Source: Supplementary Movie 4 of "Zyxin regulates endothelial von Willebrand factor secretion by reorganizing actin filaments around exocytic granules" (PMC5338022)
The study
The authors study how human umbilical vein endothelial cells (HUVECs) release von Willebrand factor (VWF), a clotting protein stored in granules called Weibel–Palade bodies, and what the actin filaments near the cell surface and a focal adhesion protein do in this release.

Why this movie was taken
It films granules and fine cortical actin together in living HUVECs treated with forskolin, a drug that raises cAMP and induces VWF secretion. No gene knockdown is mentioned for these cells. GFP-VWF (green) marks the granules and their cargo; mCherry-Lifeact (magenta) marks actin filaments. Single two-colour panel, high NA TIRF-SIM, which shows only structures close to the plasma membrane, at about 84 nm resolution. Frames are 3 s apart; the printed clock (min:s) runs from 00:00 to 02:51. Per the methods, images were acquired 5 min after adding the drug. Scale bar 1 µm. Any arrows were added by the authors to point out events.

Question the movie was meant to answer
How do VWF granules and the actin filaments near them behave over time after forskolin stimulation?

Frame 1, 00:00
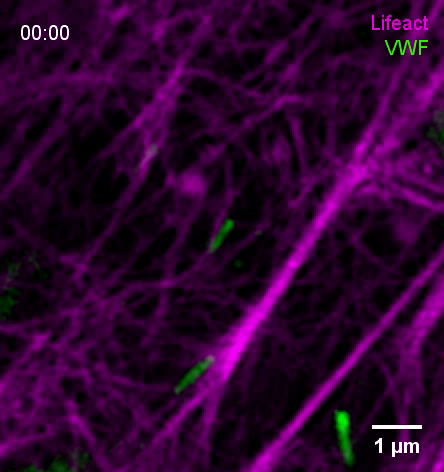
Endothelial cells package VWF as tightly wound tubules, which give Weibel–Palade bodies their rod shape. When a granule fuses with the plasma membrane, its lumen opens to the outside and the VWF unfurls. Forskolin drives this through cAMP, a slower route than the calcium signal used by agonists such as histamine. Cortical actin could act on it in opposing ways: in other work, filaments anchor granules or bar them from the membrane, while actomyosin can also gather around a granule and help squeeze cargo out. Following both partners in the same thin layer should show which behaviour accompanies release.

About five minutes into stimulation, this cell still holds intact granules close to its membrane: three compact GFP-VWF rods, roughly 0.7–1.1 µm long, show no rounding that would suggest fusion. Lifeact reveals thick parallel bundles, probably stress fibres, with a mesh of much finer filaments between them. One rod touches a thick bundle at its tip, and another lies along thin filaments in the mesh, so both could be tethered, though a single frame cannot separate attachment from chance overlap. No actin ring or coat encloses any rod. The faint, diffuse VWF patches near the margins are ambiguous: deeper granules or already released cargo.

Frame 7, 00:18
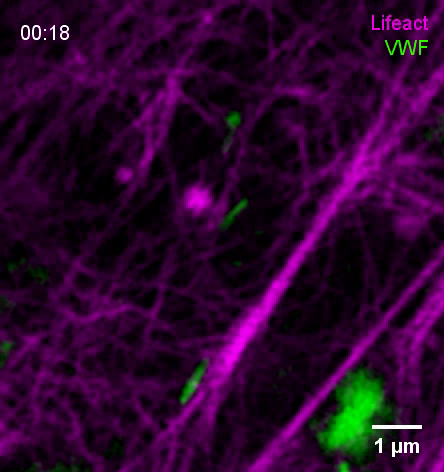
One granule has very probably just undergone exocytosis. The brightest rod, lying beside a thick actin bundle, swung through different angles for 12 s, so it was at most loosely held. By 00:15 a rounded VWF body, about 0.5 µm wide and dimmer than the rod, had replaced it, and by 00:18 this had become an irregular cloud about 1.4 by 1.9 µm. In other work, a rod collapses to a spheroid within a fraction of a second of fusion, as neutral medium enters and the VWF tubules lose their order (PMC4169479), so the rounding probably marks the open pore. The VWF signal rises about tenfold only with the cloud, as cargo unfurls out of the granule and its GFP is probably dequenched. Lifeact shows no ring or coat around the rounded body or cloud, although 3 s sampling could miss a brief one.

The other two rods stay compact. One pivots and slides beside its stress fibre, favouring a flexible association over chance overlap; the other shifts within the fine mesh. A rounded VWF spot with a faint tail newly appears above it, either a granule arriving at the membrane or an early fusion. Nearby compact actin patches lack VWF, so their role is unclear.

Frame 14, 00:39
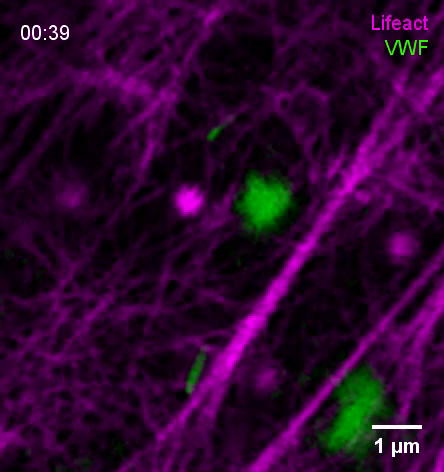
A second granule, the rod in the fine mesh, has very probably fused. Until 00:33 it stayed a compact rod, pivoting to lie along a thin actin filament. By 00:36 a rounded VWF body of about 0.4 µm had replaced it at the filament's end, and by 00:39 a ragged cloud about 1.2 µm across was centred some 0.7 µm away, over an actin-poor gap. The repeat supports fusion, rounding as the tubules lose their packing, then expulsion within about 3 s. The offset suggests that the VWF left in one direction, away from the denser filaments, rather than spreading evenly. Lifeact partly overlaps the rounded body, but that could be the same filament; no distinct ring or coat is resolved, and the neighbouring actin patch is not recruited to the site.

The first cloud stays put but dims, so released VWF probably remains trapped beneath the cell while spreading or bleaching. The upper spot is now a thin, tilting rod, making arrival likelier than the early fusion I considered. The rod beside the stress fibre remains compact, so proximity to actin does not by itself dictate release.

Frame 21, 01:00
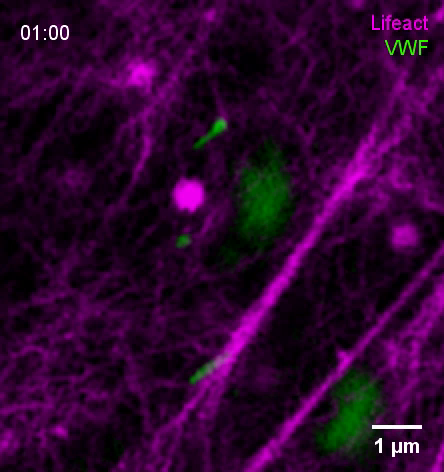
Released VWF is spreading from the second fusion site while another granule changes shape. The newer cloud stretches from about 1.2 µm across to roughly 1 by 2 µm and dims steadily, as expected if unfurled VWF is diluting in the narrow space beneath the cell, with some bleaching; the older cloud fades more slowly without much growth. Lifeact shows no ring closing around either.

The upper granule stayed a thin, faint rod until 00:48. By 00:54 its opposite end had become a brighter, rounded head about 0.3 µm wide with a tapering tail, and it kept this form while pivoting through 01:00. One end may have tipped closer to the membrane, or fusion may have started there; without a cloud, I can't tell which. A thin filament meets the head, but no coat is resolved.

A small VWF spot, probably an arriving granule seen end-on, appears and wanders near the strengthening actin patch. The stress-fibre rod swings against its bundle, still unfused.

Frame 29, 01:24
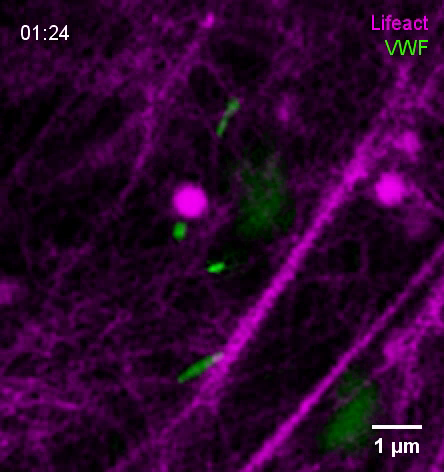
No granule clearly fuses in these 24 s, but several stay poised at the membrane. The upper granule keeps pivoting with its swollen head and thin tail; by 01:24 the head is dimmer and slightly narrower, but it is still a bulb and releases no cloud. A shape that survives so much turning is hard to explain by tilt alone, so one end of the granule is probably deformed or swollen. Fused rods in other work usually collapse within seconds (PMC9167223), so an open pore at the head now looks less likely, though not excluded. An actin patch appears beside its head by 01:03, brightens by 01:09 and is faint by 01:12. It neither encloses the granule nor triggers release, so this may be chance proximity.

The small VWF spot stays beside the large actin patch and brightens by 01:21, probably as the granule moves closer to the membrane. A second bright spot, under 0.4 µm long, appears abruptly at 01:24; it could be an arrival or early fusion, and subsequent spreading would distinguish them.

Another VWF-free actin patch builds beside the thick bundle, suggesting that such patches can form independently of release. The stress-fibre rod brightens but stays compact, its tip still on the bundle, while both released clouds fade.

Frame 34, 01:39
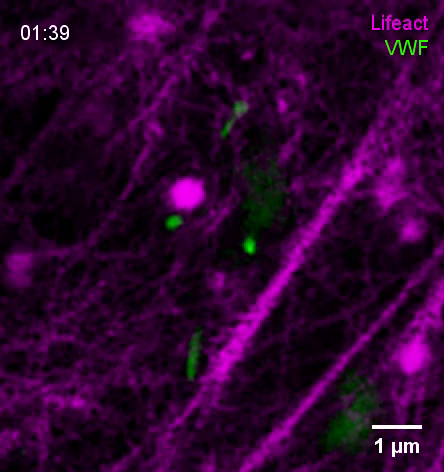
No new release occurs; the granules remain mobile at the membrane. The bright spot that appeared at 01:24 travels about 0.8 µm toward the second cloud while turning and staying compact. Both earlier fusions produced clouds within seconds, so this is probably an intact granule seen obliquely. A small actin patch touches it at 01:30 but is left behind by 01:33, arguing against a coat forming around it.

The stress-fibre rod loses contact between 01:33 and 01:36: its bundle-side tip swings away while its far end barely shifts. That contact was therefore reversible, and something unseen may hold the far end. Leaving the bundle brings no release, at least not yet.

The other spot and the large actin patch shift slightly together, hinting at a link, though the patch never surrounds it. The patch beside the thick bundle disperses by 01:30, while others build up without VWF, supporting actin turnover independent of release. The upper granule briefly swings round and back, keeping its swollen head and thin tail, without a cloud.

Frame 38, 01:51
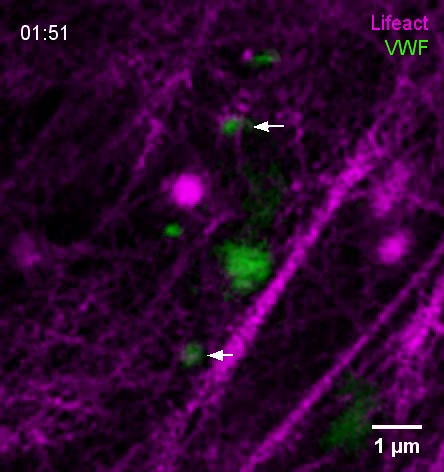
A third granule has very probably fused, and two more have rounded up. The mobile spot beside the second cloud was a short rod at 01:42, a rounded body about 0.5 µm wide at 01:45, and a spreading VWF cloud over 1 µm across by 01:51. That outcome supports the earlier reading of an intact granule. Lifeact shows no distinct ring around this release.

The upper granule kept its head and tail through 01:45, then became a single rounded body at 01:48, before any Lifeact had gathered on it. By 01:51 Lifeact arches over one end and down both sides of the VWF body, like a ring with one open side. The stress-fibre rod rounded between 01:48 and 01:51, about 15 s after leaving its bundle, and Lifeact overlaps its VWF. The first three releases also passed through such a rounded, dim stage, so both granules have probably fused and are starting to recruit actin, perhaps to help squeeze cargo out, but neither has a closed coat.

Meanwhile, the spot beside the large actin patch touches it at 01:42 and then separates, weakening the suggested link. A short new rod reaches the membrane layer at the top of the view by 01:48.

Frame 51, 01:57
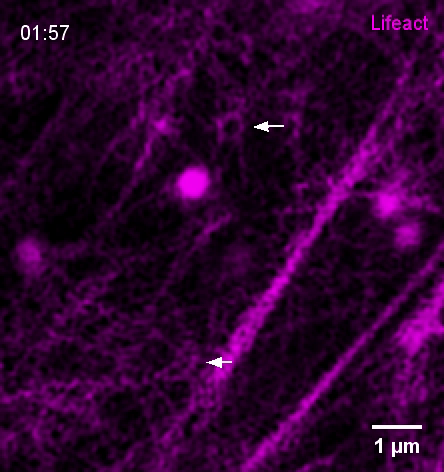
The upper granule now has an actin shell: Lifeact closes into a thin ring about 0.4 µm across by 01:54 and keeps it at 01:57, with compact VWF in its centre. The granule rounded at 01:48 without Lifeact and was arched over by 01:51, so the coat assembled within about 6 s of rounding, probably on membrane that had already fused. Faint VWF now lies just outside the ring on one side, as if a little cargo is escaping through a narrow pore. In other work, such coats recruit myosin II and contract to expel VWF; here most cargo is still held and contraction is not yet visible. Mesh gaps can look similar, but the ring's match to the VWF argues against chance.

The former stress-fibre rod remains a mottled VWF body overlapped by fine Lifeact signal, without a clear closed ring. The third cloud stays broad but dims, and a faint Lifeact haze now lies within it, perhaps weak actin recruitment after release. So fusion may proceed with or without a distinct coat. The rod at the top remains intact. VWF is absent from the final view only because its channel is switched off while the clock is held.

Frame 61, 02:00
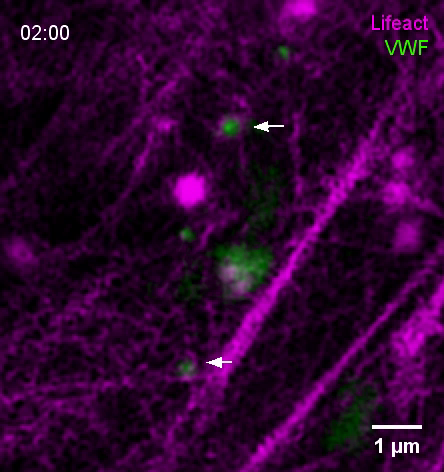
Actin is now gathering where a granule has already released its VWF. The faint Lifeact haze in the third cloud becomes, within 3 s, a distinct patch about 0.6 µm wide on one side of it, roughly 15 s after that granule rounded up. This strengthens the earlier hint of recruitment after release. Actin may be assembling on remaining granule membrane or helping retrieve it, but VWF-free patches also brighten elsewhere, so coincidence is possible.

The upper granule's compact VWF still sits within a Lifeact ring about 0.4 µm across, with the same faint VWF just outside it. The coat has persisted without shrinking and without a burst of release, so assembly and squeezing may be separate steps. The former stress-fibre rod holds a smaller, dimmer VWF body with Lifeact curved along its edge; cargo may be leaving, though no cloud appears.

The topmost rod shortens abruptly to a dim spot about 0.25 µm across. With no cloud or touching actin, it has more likely tilted end-on or withdrawn from the membrane than fused.

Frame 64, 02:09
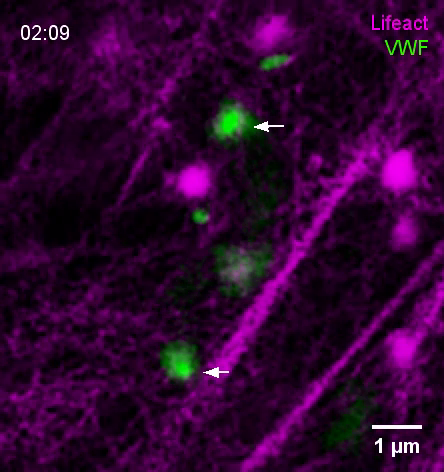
Both granules that gathered actin now release most of their VWF, within 3 s of each other. Through 02:03 each held a small, dim VWF body, with Lifeact around or along it. At 02:06 both bodies brighten, and by 02:09 each has spread into a rounded cloud about 0.8 µm across, brightest inside. The upper granule's Lifeact ring survives this: it still surrounds the bright core at 02:09, about 0.5 µm across and fainter than before, while VWF spreads beyond it. No distinct rim remains at the lower one.

Release thus comes 15–18 s after rounding, against 3–6 s for the three granules without a visible coat. The pores probably opened at rounding but stayed too narrow for bulk VWF until now; sudden brightening fits cargo unfurling as it leaves. A coat could be holding the granule open until expulsion, or slow expulsion could simply give a coat time to form. The ring widens slightly rather than shrinking, so squeezing by contraction is not seen, though 3 s sampling could miss it.

The topmost granule is again a compact rod at 02:03, confirming that it had tilted. The actin patch in the third cloud breaks up into a haze by 02:09 as its VWF dims.

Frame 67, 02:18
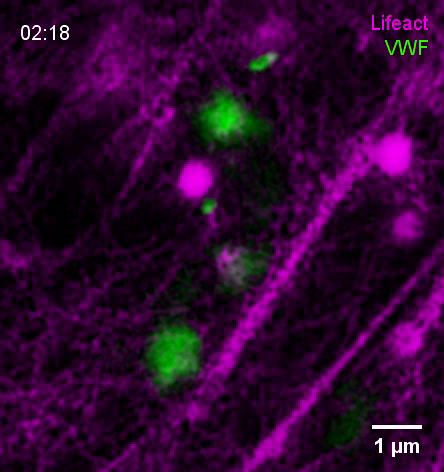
The two actin-associated granules have now clearly expelled their VWF, but at different speeds. The lower cloud jumps from about 0.8 µm to 1.1 by 1.3 µm within 3 s, then barely grows and turns even and slightly dimmer, as if most cargo left in one burst. The upper one, whose granule has the clear Lifeact ring, widens more gradually to about 1.1 µm plus a faint extension to one side, and keeps a bright core. The ring still encloses that core at 02:12, opens into a dim, distorted arc by 02:15 and is gone by 02:18. The coat therefore outlasts the start of bulk release by 6–9 s and fades without a visible drop in diameter. Some VWF may have been held inside it, near the pore, until it came apart; squeezing remains unproven.

Actin regathers at the third release site, growing into a distinct patch by 02:15 and breaking into fragments by 02:18. Its return at a spot marked by earlier release makes a link to leftover granule membrane likelier than chance.

The topmost rod and the small spot beside the large actin patch stay compact, although Lifeact overlaps one end of the rod.

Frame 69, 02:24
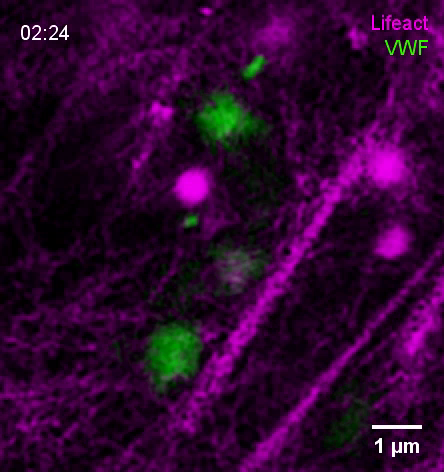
No new granule fuses, but actin at the third release site goes through a fast cycle of assembly and loss. The Lifeact fragments there gather by 02:21 into one compact spot about 0.35 µm across within the fading VWF, and by 02:24 only haze remains. That is far smaller than the cloud, so actin may be condensing on collapsed granule membrane, perhaps during retrieval. Contraction of a coat is another possibility, but no hollow ring precedes the spot.

The upper cloud loses its bright core without widening, as if its remaining VWF has decompacted or bleached; the lower one barely changes. Both probably stay confined beneath the cell.

The topmost rod pivots free of Lifeact overlap, so that contact was transient. The small VWF spot moves about 0.5 µm around the large actin patch, weakening any firm link. Two VWF-free patches beyond the stress fibre drift 0.3–0.4 µm in a similar direction, one brightening while the other blurs and dims, so these are mobile, remodelling structures rather than fixed anchors.

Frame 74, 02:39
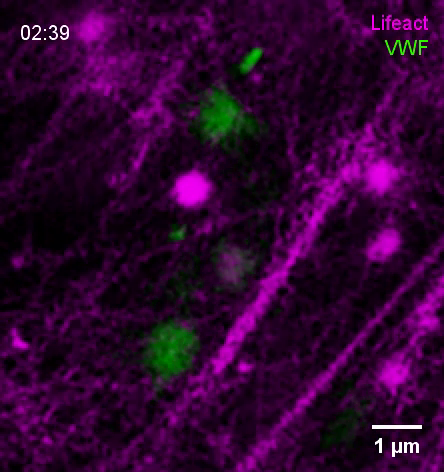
No granule fuses in these 15 s, while actin at the third release site pulses again. Lifeact condenses by 02:27 into a spot about 0.4 µm across inside the fading VWF, disperses by 02:30, then persists as a weak haze. Repeated assembly and loss at one place fits an actin nucleator held on leftover granule membrane better than a single contraction; retrieval is still a guess, since the membrane is unlabelled. The two latest clouds dim without spreading, so active expulsion appears over.

The topmost rod gains a tiny actin spot near its lower end by 02:33, yet stays compact. The small VWF spot keeps moving beside the large actin patch and dims by 02:39, probably tilting or withdrawing slightly from the membrane.

One end of the thick bundle fades over about 1 µm from 02:30, by disassembling or lifting out of the TIRF layer. VWF-free patches condense elsewhere, so cortical actin keeps remodelling independently of release.

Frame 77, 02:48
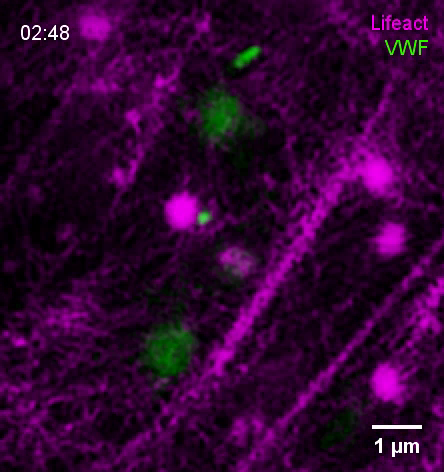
Actin gathers once more at the third release site, still with no new fusion. The Lifeact haze there stays weak through 02:45, then condenses by 02:48 into a patch about 0.6 µm across over the last of the VWF. Coming about 20 s after the previous peak, this again favours a lasting nucleation site, probably on leftover granule membrane, over one contraction that ends with expulsion.

The small VWF granule regains its brightness by 02:42 while shifting about 0.5 µm, so its earlier dimming was a brief tilt or retreat from the membrane. It stays compact as the large actin patch travels about 0.5 µm and meets it by 02:48. The patch lies against one side only, so this is contact, not a coat.

The topmost rod pivots away from its tiny actin spot, unfused. Beyond the stress fibre, a VWF-free patch condenses and brightens, while both latest clouds dim slightly in place.

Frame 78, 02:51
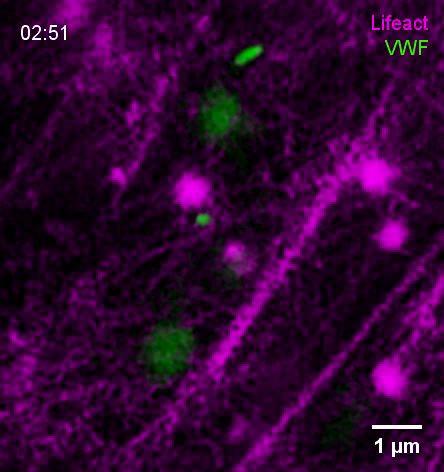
The small VWF granule and the large actin patch part again, so their contact at 02:48 was a passing encounter. The patch travels about 0.4 µm in 3 s while the granule barely shifts and stays compact; a firm link would have dragged it along. Something outside the patch probably holds the granule, or it simply moves more slowly.

At the third release site, Lifeact tightens from a 0.6 µm patch into a spot about 0.4 µm across at one edge of the last VWF, as in earlier pulses, again fitting repeated nucleation on leftover granule membrane. Elsewhere the mesh loosens and one VWF-free patch breaks up, so the cortex is still turning over.

The topmost rod remains intact, and the two latest clouds stay in place. Of the five probable releases seen, only two had Lifeact gathered around or along the granule beforehand, one as a clear ring. Those two also held their VWF longest after rounding. Under forskolin, then, a resolvable coat accompanies some releases but does not seem to be required for all, though 3 s sampling could miss brief coats.

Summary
Endothelial cells store VWF as coiled tubules in rod-shaped granules. Fusion opens the granule, so VWF unfurls and its GFP brightens. In this forskolin-treated cell, granules pivoted and slid near the membrane, and their contacts with actin were mostly reversible. Five probable releases followed. In three, a rod rounded up and became a cloud within 3–6 s, by 00:18, 00:39 and 01:51, with no resolved actin coat beforehand.

Two other granules rounded at 01:48–01:51 and behaved differently. Lifeact gathered on both, arching over the upper one by 01:51 and closing into a ring about 0.4 µm across by 01:54. Both held most of their VWF for 15–18 s, then released it from 02:06. In other work, collapse to a sphere follows fusion (PMC4169479), and faint VWF lay outside the ring from 01:51, so the pore was probably open but narrow. The ring lasted into release: it was about 0.5 µm across at 02:09, still closed at 02:12, an arc at 02:15 and gone by 02:18, with no visible contraction.

The clouds then dimmed, probably by dilution and bleaching. Actin gathered repeatedly at the third release site from 02:00 to 02:51. The topmost rod and one small granule stayed unfused.

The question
The movie answers this partly. Granules move through a changing actin cortex, touch filaments and patches briefly, and release VWF with or without resolvable actin gathering. The clearest sequence is the upper granule: rounding at 01:48, a Lifeact arch at 01:51, a closed ring at 01:54, and bulk release from 02:06 with the ring still present. The authors' arrows follow this granule from 01:42 and the lower one, where the actin is less clear, from 01:48. The first three releases lack a visible coat beforehand, but 3 s sampling could miss one. Coated granules released later after rounding, yet the movie shows association and order, not whether actin holds cargo back or expels it. One cell, without perturbation, cannot settle that.

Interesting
Actin stayed raised at the third release site and condensed at 02:00–02:03, 02:15–02:21, 02:27 and 02:48–02:51. Leftover granule membrane may keep nucleating actin, perhaps for retrieval; in other work, clathrin-coated retrieval from fused granules appears 20–75 s after fusion (PMC5558267), a similar time. I am fairly sure of the recurrence, much less of the cause. A granule-membrane marker such as CD63 or P-selectin, with Arp2/3 or formin inhibition, would test it.

The two actin-associated granules rounded and released within about 3 s of each other, almost 5 µm apart. A shared cAMP or calcium trigger is possible, but one pair could be coincidence. Many paired events imaged with a cAMP or calcium sensor would tell.

Round, VWF-free actin patches became brighter and more numerous, while the thick bundle frayed. Forskolin may lower RhoA activity and shift actin from stress fibres to podosome-like patches. The change is clear, but the cause is a guess and bleaching may add to the fading. Untreated controls, a RhoA sensor and cortactin or vinculin labelling would test this.

